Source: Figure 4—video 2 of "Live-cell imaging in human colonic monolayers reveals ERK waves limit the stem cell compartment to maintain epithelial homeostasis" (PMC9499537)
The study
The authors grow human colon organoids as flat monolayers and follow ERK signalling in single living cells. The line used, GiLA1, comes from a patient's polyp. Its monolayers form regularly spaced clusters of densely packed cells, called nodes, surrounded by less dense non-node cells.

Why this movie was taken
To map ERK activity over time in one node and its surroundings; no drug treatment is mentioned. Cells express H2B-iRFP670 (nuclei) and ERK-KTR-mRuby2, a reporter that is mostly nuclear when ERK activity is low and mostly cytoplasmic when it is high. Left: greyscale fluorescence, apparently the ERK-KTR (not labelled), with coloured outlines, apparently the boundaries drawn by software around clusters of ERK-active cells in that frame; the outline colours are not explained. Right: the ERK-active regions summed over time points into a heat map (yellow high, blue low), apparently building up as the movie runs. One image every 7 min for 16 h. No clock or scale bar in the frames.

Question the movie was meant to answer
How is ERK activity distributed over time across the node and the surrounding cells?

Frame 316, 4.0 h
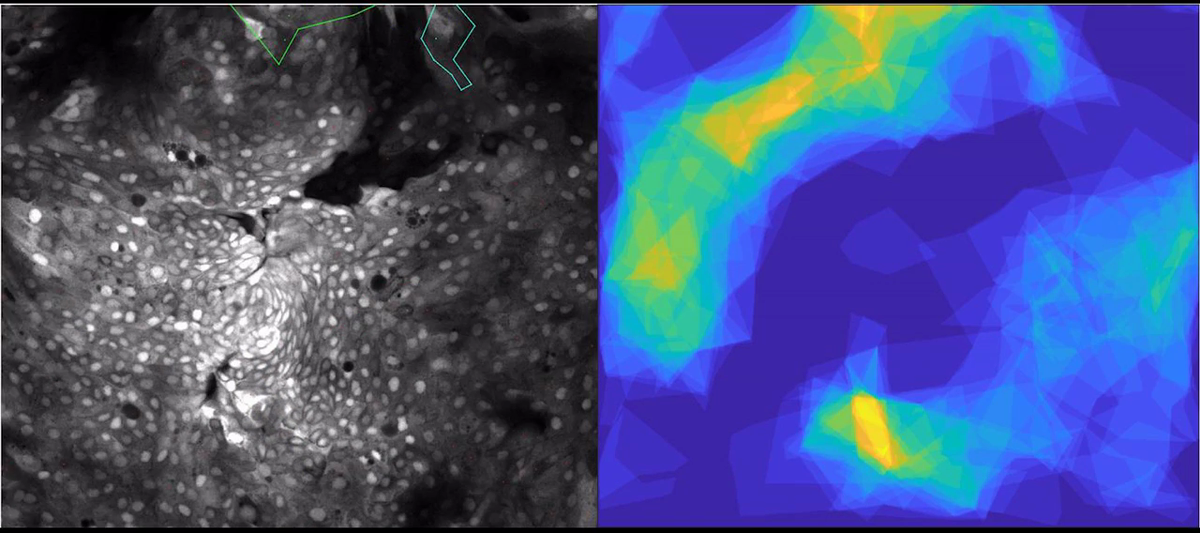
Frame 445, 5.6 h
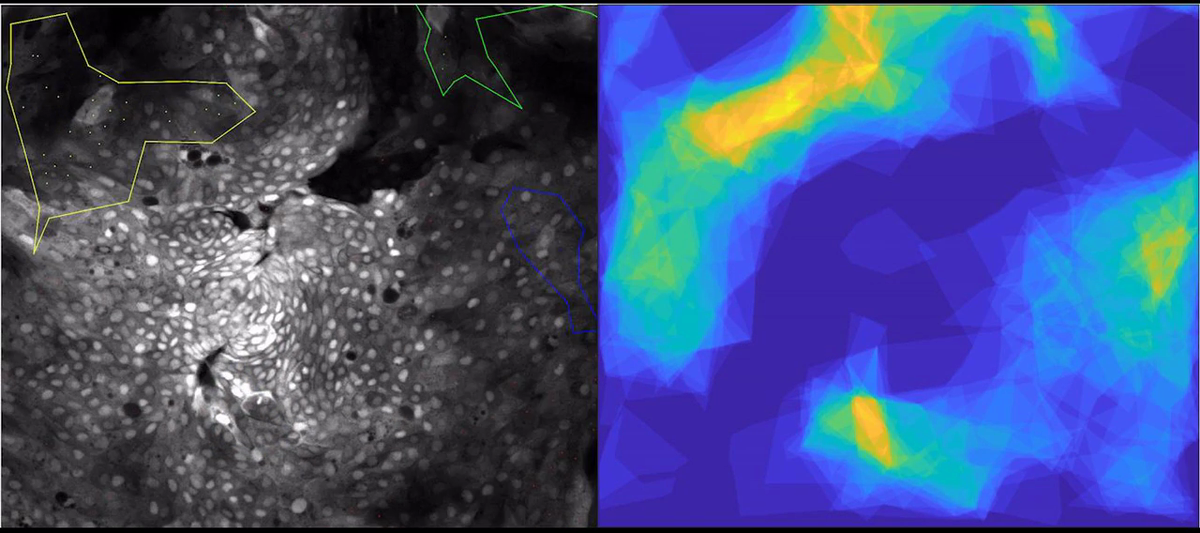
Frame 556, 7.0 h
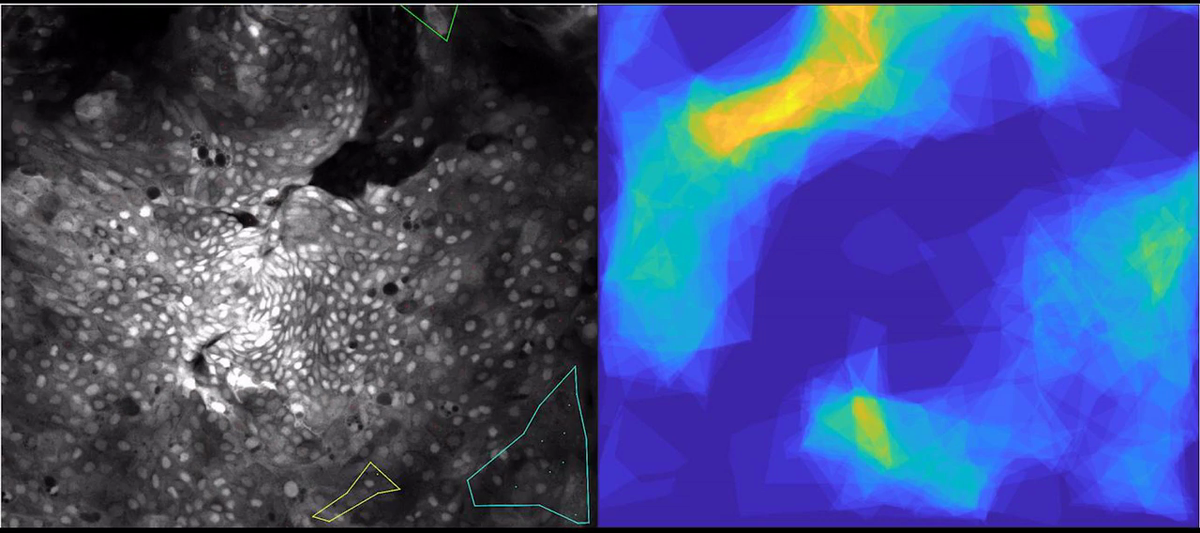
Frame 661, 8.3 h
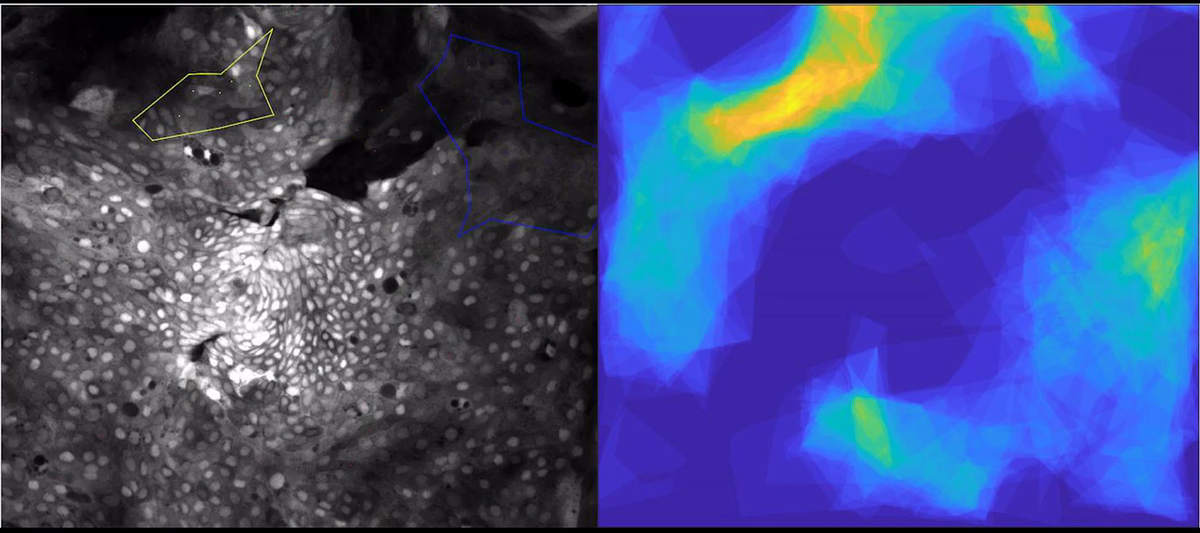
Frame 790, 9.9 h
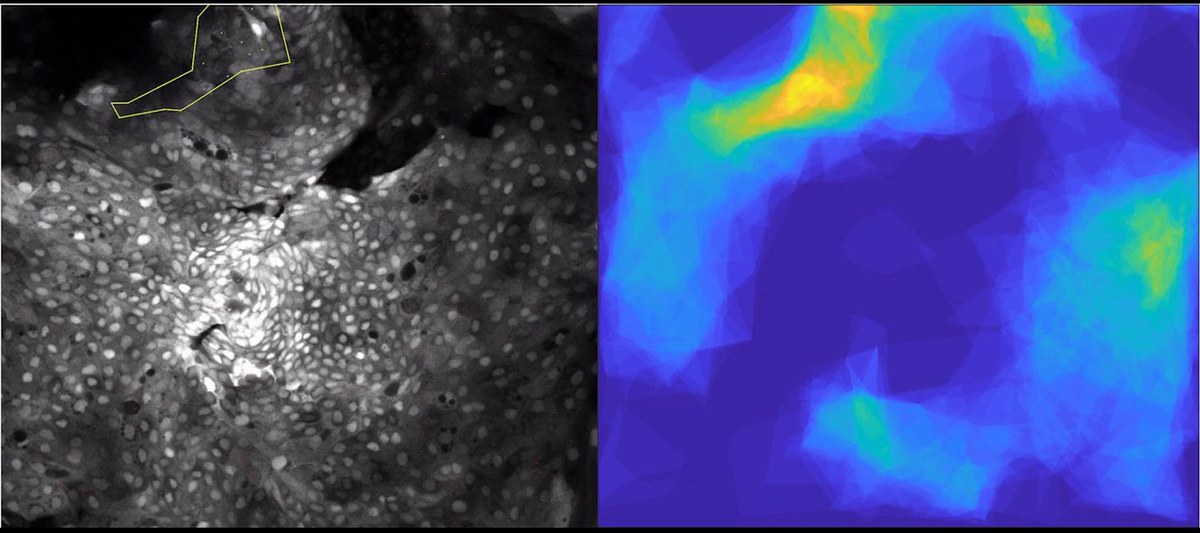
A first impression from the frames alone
Right-hand ERK pulses stop at nearly the same line, several cells outside the visibly crowded rim. Frames: at 0.0 h the right-hand domain touches the crowded cells. Later domains on that side (about 3.2, 3.7, 4.6, 5.0, 7.8, 8.7, 9.1 and 15.5 h) end inward at roughly the same position, farther out. The summed map keeps a nearly straight step in counts there from about 3.2 h to the end. Cells between the step and the packed rim mostly keep bright nuclei. Inference: there may be a third zone, a ring of ordinary-looking cells that no longer relay activity. It could be a fate or receptor boundary ahead of the density boundary, or territory the node has acquired since the first pulse. A plain threshold on cell density, or a decaying ligand signal, could also place the line there.

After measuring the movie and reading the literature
ERK-quiet flank of a node is moderately crowded
On one side of one colon-organoid node, ERK pulses do become rare several cells outside the visibly packed rim, but those quiet cells are smaller and more crowded than the outer cells and the change is gradual, so the movie does not show a separate third zone; what silences them was not established.

Three needed tests are missing: no second node could be measured, no fate marker exists, and wave origins were not mapped. The cause of the pattern is therefore untested.

The reader saw ERK-active regions stop several cells outside the packed rim and proposed a third zone of ordinary-looking, unresponsive cells. Figure 4-video 1 is the same field with a nuclear channel for ten hours, so single cells could be measured.

The quiet gap is real in this sector of this node. The packed rim lies at about 80-110 um; the midpoint of ERK activity lies at about 175 um. Pulse rates fall from 0.6 to 0.04 per cell-hour across 128 tracks in five bands. This is in raw single-cell ratios, so outlining did not create it. In the PMA movie the same measure rose from 17% to 87% active in the densest cells, so dense cells are readable.

The rest does not hold as described. Outline edges scatter (89 outlines, 110-388 um) and the summed map rises smoothly. The gap cells are not ordinary: they are 1.4 to nearly 2 times as dense as outer cells, with nuclei about a third smaller. The ERK front lies on the outer slope of a broad density gradient in five of five slices of the sector.

Does crowding silence the cells? Evidence is mixed. Between early and late periods 18 of 28 tracked flank cells became both denser and less active, and over 76 tracks the two changes correlated (rho -0.33, block-bootstrap 95% -0.50 to -0.13). Against this, with C/N > 1 only 10 of 28 fell and 7 rose. A wider density radius weakened the correlation (p = 0.09). The front and density contour moved together only as one shift near five hours, when image brightness also rose; within each half there was no significant link. The three other sides showed no within-cell link, and activity fell below the node without any density change. Radius also adds to density, and the flank responded during the first half hour at densities where it was later silent.

I therefore keep the spatial statement and give crowding or maturation only about 55% as the main cause. A fate boundary or a signal set by distance remains possible.

Figure 4A shows this quiet area beside the density map, and Figure 7 draws a transit-amplifying ring with ERK fading toward the stem region. Figure 3F plots waves against distance from a dying cell, not from a node. What is left as new is a profile of ERK against distance and density on one flank of one node.

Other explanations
1. Fate or receptor boundary (reader's third zone): ~17%. For: residual radius effect; at C/N > 1 the front's median width is 22 um, narrower than the density gradient. Against: that width has 95% 0-75 um; activity and pulse rate are graded. Fig 2 shows LGR5, MYC, Ki67 in nodes but compares node with non-node only. Needed test, marker staining of this field, cannot be run.

2. Ligand decay or location of dying cells: ~20%. For: residual radius effect; waves shorten and weaken with distance and deaths tend to be non-node (Fig 3F, 3H). Against: Fig 3F shows loss over hundreds of um, much broader than this front. Wave origins were not mapped.

3. Node acquiring territory: fits the ~5 h shift but is one event. Cells at 150-200 um moved radially 8 um or less until ~8.7 h; cells at 200-260 um drifted inward by up to 12 um at ~7.5 h.

4. Artefact of clustering, outlines or unreadable dense cells: ~5% as sole cause. The spatial gradient is in single-cell ratios at thresholds 0.8-1.1, and in the PMA movie active fraction in the densest bin rose from 0.17 to 0.87.

5. The wide first pulse as a start-of-imaging response: possible. At equal density (34-40) activity was 0.22 (n = 46) then and 0.02 (n = 206) at 0.6-3.5 h; this also shows density is not an absolute gate.

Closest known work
PMC9499537 (opened): nearest. Same field, quiet node and active surroundings, graded Fig 7 model. Left as new: single-cell ERK profile and pulse rate against distance and density on one flank of one node, with a midpoint ~65 um outside the rim.

PMC5988836 (opened in part): live EGFR- and Wnt-dependent ERK pulses in mouse intestinal cells, with some spread between cells. Differs: pulses occur in crypt cells, no density front. Its reference list names Aoki 2013 on stochastic ERK activation and density-dependent proliferation (not opened; a lead only).

PMC6606648 (opened in part): graded phospho-MEK/ERK along differentiation in colorectal cancer organoids. Differs: fixed cells, opposite direction (high with EphB2), no density test.

PMC4337632 and PMC11308913 (abstracts only): radial ERK bursts in mouse skin; apoptosis-induced ERK waves in MCF10A.

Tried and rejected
Early outline extractions failed (IoU with first map 0 and 0.01-0.37); only the better one was used, for edge positions. Rejected: a fixed stopping line; clustering artefact as sole cause; bulk radial drift as cause of the ~5 h shift; a universal density threshold. My own stronger claim, that the front follows density in time, was also withdrawn: it failed within halves, in the three other sectors, and largely at C/N > 1. Replication in Fig 6-video 1 failed its control.

